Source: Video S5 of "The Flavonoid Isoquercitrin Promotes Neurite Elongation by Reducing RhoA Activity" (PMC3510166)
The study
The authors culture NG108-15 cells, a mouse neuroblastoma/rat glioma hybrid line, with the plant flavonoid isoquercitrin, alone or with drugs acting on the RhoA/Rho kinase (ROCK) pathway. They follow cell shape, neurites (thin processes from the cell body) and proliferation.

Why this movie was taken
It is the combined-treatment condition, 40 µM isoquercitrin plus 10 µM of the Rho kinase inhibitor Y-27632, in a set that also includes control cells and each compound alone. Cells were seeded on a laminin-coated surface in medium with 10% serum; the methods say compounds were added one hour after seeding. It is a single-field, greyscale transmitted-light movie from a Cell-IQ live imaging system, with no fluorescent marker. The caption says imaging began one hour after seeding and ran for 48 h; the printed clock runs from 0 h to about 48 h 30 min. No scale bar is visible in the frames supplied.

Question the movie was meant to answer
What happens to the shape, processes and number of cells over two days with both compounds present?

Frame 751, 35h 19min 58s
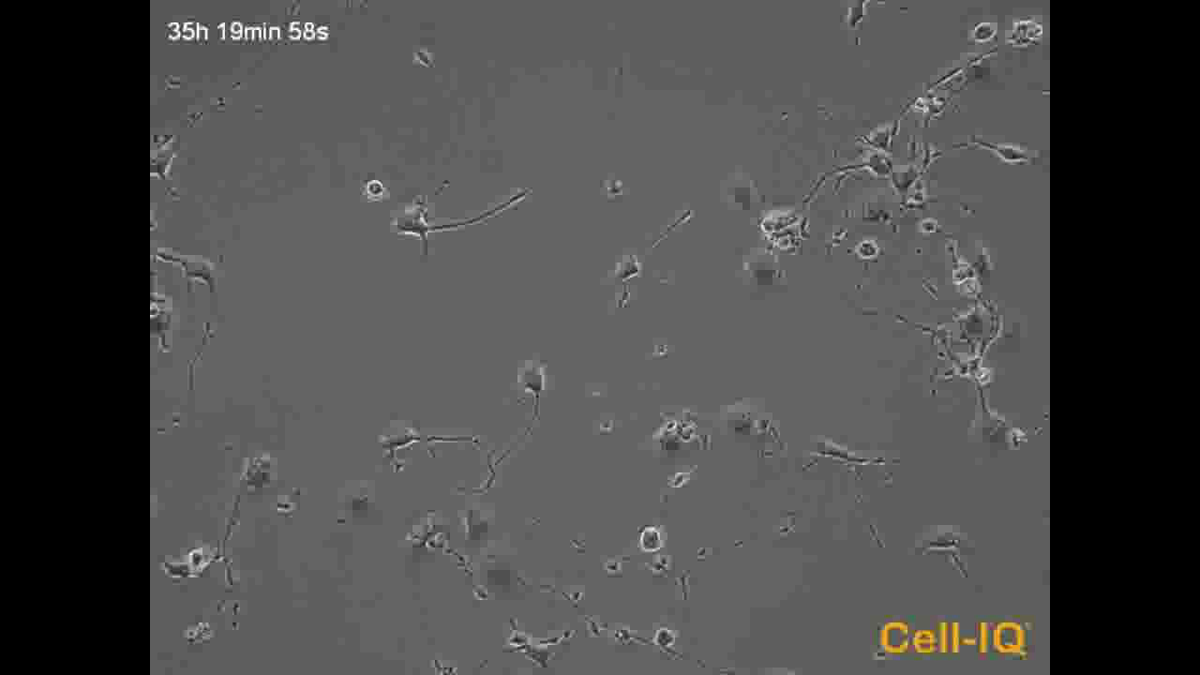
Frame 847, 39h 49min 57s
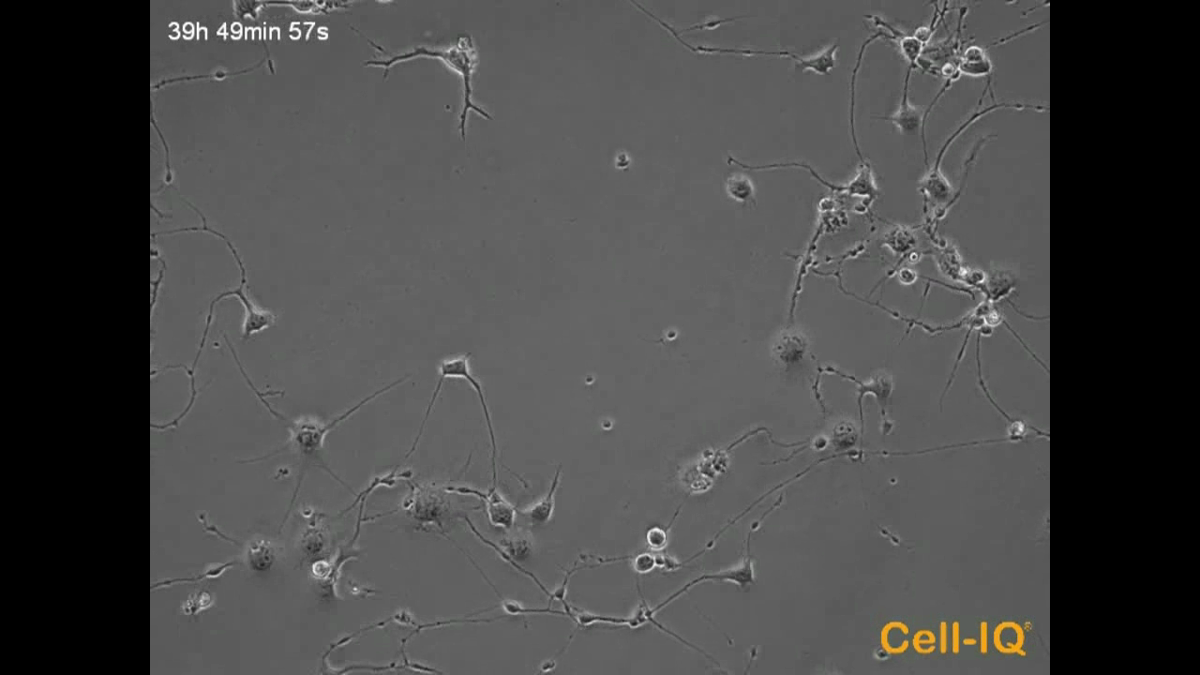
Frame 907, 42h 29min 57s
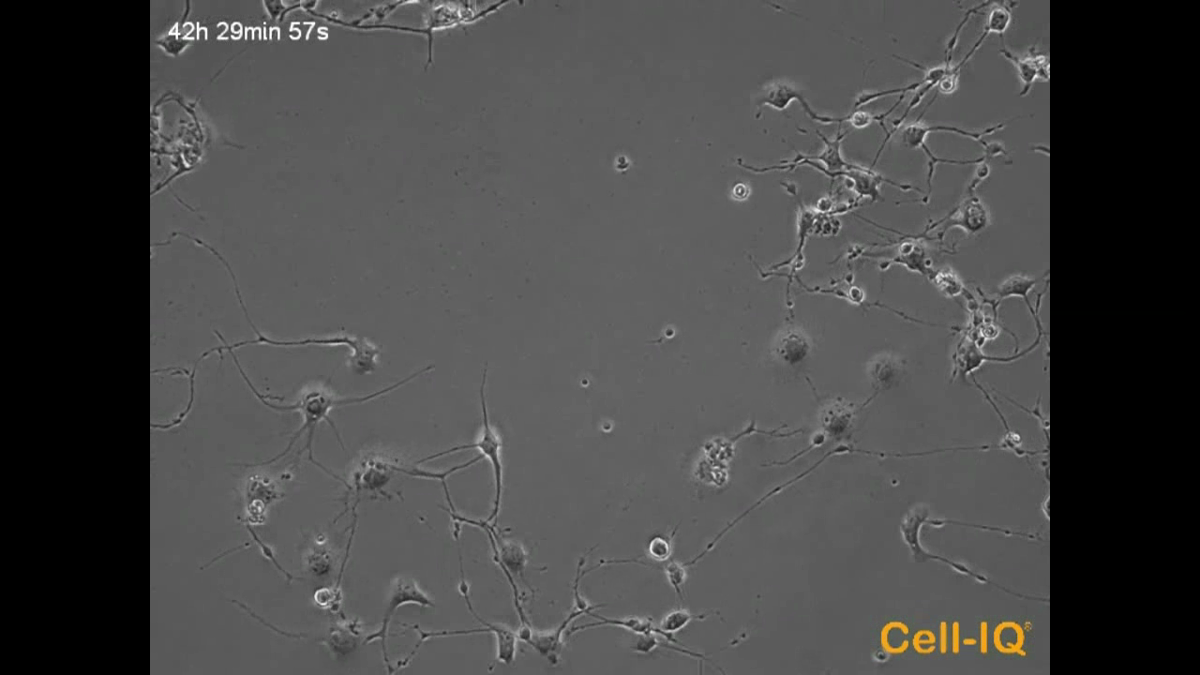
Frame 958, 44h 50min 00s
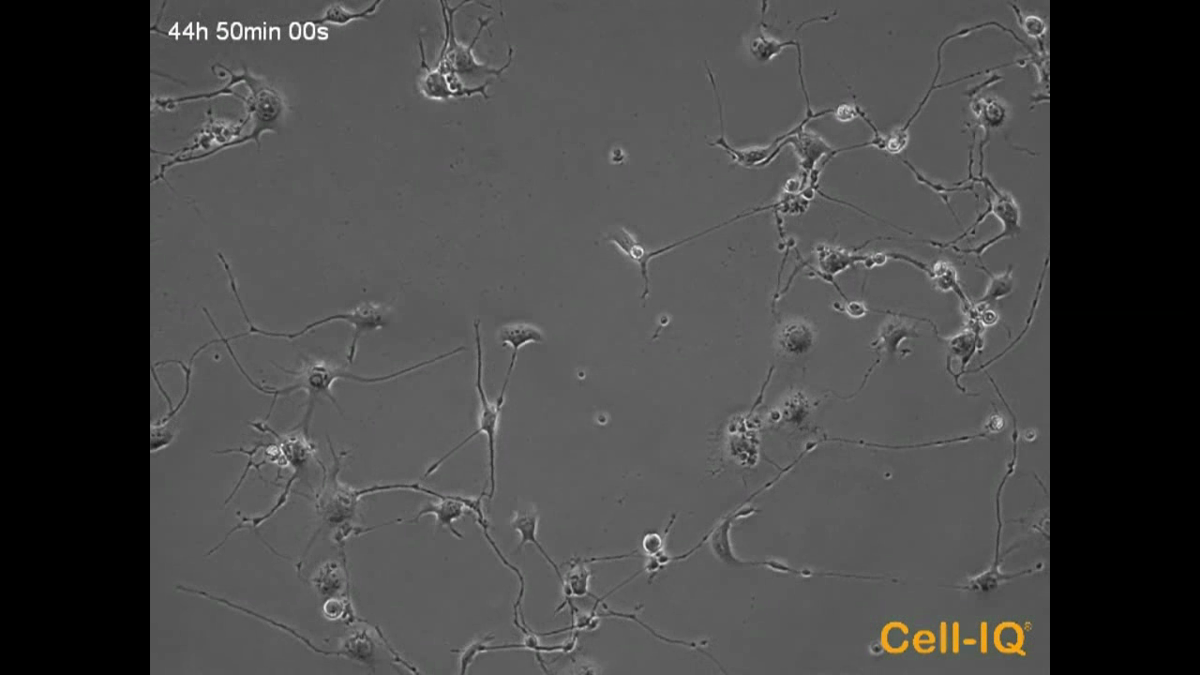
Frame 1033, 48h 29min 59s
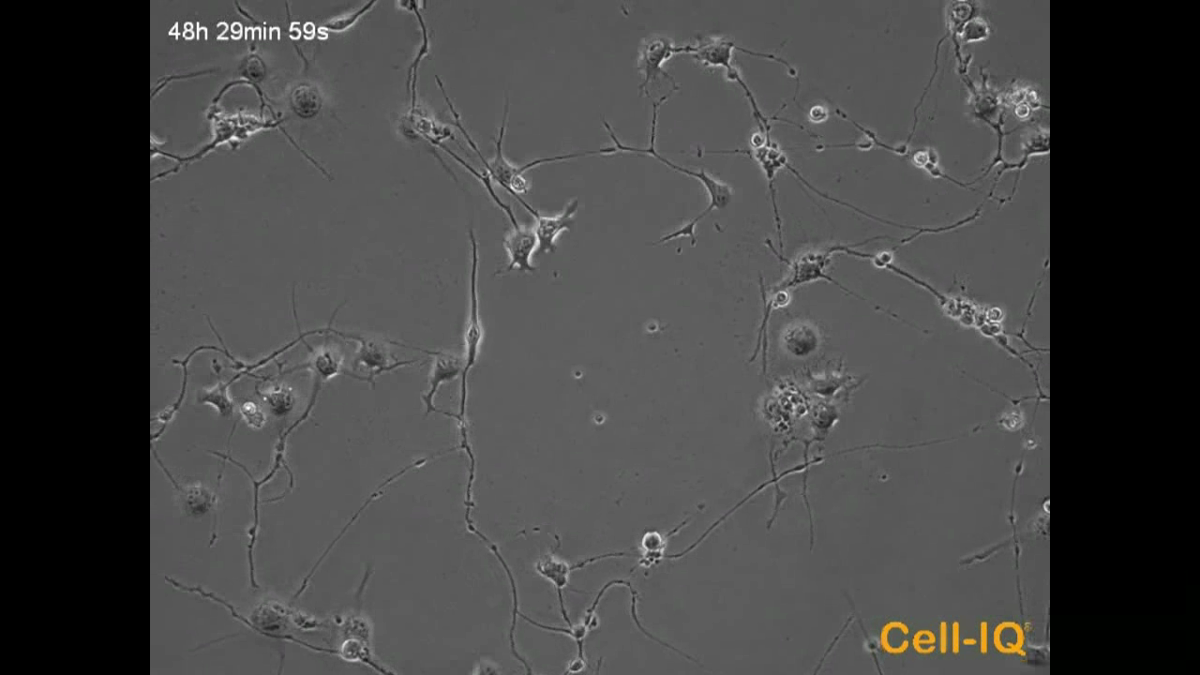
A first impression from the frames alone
A tiny, probably anucleate fragment keeps a short process that changes direction. Seen: at about 38h40 this small sphere has fine threads. From about 40h it carries one short tail on one side, which points another way by the late frames, while two similar specks nearby stay bare. It hardly travels. Inference: it may be a nucleus-free piece of a broken process that still assembles cytoskeleton hours after separation. Anucleate neural fragments can move in other systems, but passive drag of a stuck thread would look similar at this resolution.

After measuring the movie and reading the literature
Speck's first tail came from another cell
A tiny sphere in the dish does carry a short thread that later points the other way, but the first thread is the broken end of a neighbouring cell's process that touched a previously bare speck, and the change of direction is mostly the speck shifting around and across a fixed point; what moved it is not settled.

The first reader saw a small sphere with a short tail that later pointed another way, and wondered whether a nucleus-free scrap of neurite was still building cytoskeleton. The picture is real, in one sphere of three tracked. The history of its first tail is ordinary; the force behind its later movement cannot be tested without markers.

Traced backwards, the sphere rides as a bead on a migrating cell's trailing neurite and is left beside it at about 25.8 h, while the neurite continues unbroken. It then sits bare for about twelve hours. Its size resembles a neighbouring speck that never gains a tail.

The first tail arrives from outside. From about 35 h a granular cell sends fine threads past the sphere. At about 37.6-38.2 h a branched thread, still running to that cell, meets it, and the sphere shifts about 9 px. The thread then fades, leaving a branched stub. These are the 'fine threads' noted at 38 h 40.

The change of direction is mostly movement of the sphere. The knot on the left thread keeps almost the same place from about 40 to 45 h, while the sphere moves about 8 px up and then about 13 px left, onto the knot's position. After frame 935 two bare specks keep their separation within 3 px and a debris dot holds still. Earlier than about frame 870 those specks wander more, so small early shifts are unsafe. The late right-hand thread lies where the sphere used to sit. I infer a left trace, but no donor was seen, so growth is not excluded.

What moved the sphere is open. Of three large shifts, one came with visible thread contact. One coincided with a cell approaching, but its detected edge stayed at least 41 px away. The largest went on with no bulky cell within about 109 px. Slow recoil or contraction of the severed stub would both fit. An intrinsic tail grown by the sphere is not needed.

No freestanding tailed speck was found in sampled frames of three comparison movies, with one field per condition, so no drug effect follows.

The source paper does not mention this. It describes tails that stick because rear adhesions release late, which plausibly leads to broken ends. The nearest paper opened, PMC7617726, describes anchored retraction fibres that detach and leave swellings for hours. What is left is one anecdote: a speck snagged by a neighbour's broken thread. I score it low.

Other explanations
1. Living anucleate fragment that grew its own tail. Against: bare about 12 h, then the first tail is seen arriving from another cell; the neurite that dropped the speck was not broken. For: the right-hand thread appears after 989 without a donor. About 5%.
2. The severed stub is still contractile and draws the speck onto itself at 963-999. For: left thread shortens, the speck ends on the knot's position, no cell is near. Against: the move follows a stretch and could be slow recoil; then the speck overshoots slightly and later moves up again, which simple shortening does not predict. About 25%, compatible with the first-tail origin above.
3. Stage drift or compression. Against: L, B and a debris dot do not share the late movement. Under 3%.
4. Passive medium flow. Against: L and B stay within about 3 px after 935; but attachment could differ. About 10%.
5. Migrasome-like swelling as the origin of the speck. The bead on a trailing neurite fits loosely; apparent size with halo (about 10 micrometres, assuming Fig. S3 has the same field) is above the 0.5-3 micrometres in PMC7617726, though the dark core is smaller. Not excluded.

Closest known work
Nearest opened: PMC7617726 (passages read): substrate-anchored retraction fibres detach from cells and leave swellings that last hours. Same kind of cell-free remnant; it does not, in the passages read, describe a remnant snagging or moving a separate speck.
PMC3510166 (source, opened): same cells and the sticky-tail behaviour; no broken ends or specks.
PMC11081009 (opened, passage): retraction fibres are left by trailing edges and retracted protrusions.
PMC4552846 (abstract only): cut anucleate Dictyostelium and leukocyte fragments bleb; shows anucleate activity is possible.
PMC9856751 (abstract only): neurites severed by mechanical tearing in Drosophila.
PMC2034605 (abstract only): forces of neuronal filopodia and lamellipodia.
The isolated growth cone search gave no direct match. Left as new: only a single anecdote of a speck snagged by a broken thread.

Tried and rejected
Late stage drift. First tail as an outgrowth of the sphere. Sphere as a piece of a process seen breaking: not supported; its earlier origin is unresolved and may be a free speck picked up between 457 and 463.
Weakened on re-check: that a visiting cell moved the sphere (1 of 3 shifts with visible contact); that a bare-stage touch at 645 moved it and it returned. The 4 px outward step at 643-645 holds against a steady L-B, but the return at 649 coincides with a 5-7 px change in L-B. L and B are not fixed references before about 870: L-B wandered up to about 9 px at 803-835 and from (-17,-49) to (-12,-35) between 645 and 757. So bare specks also shift.
The fixed-threshold detector was replaced by a contrast-normalised one.

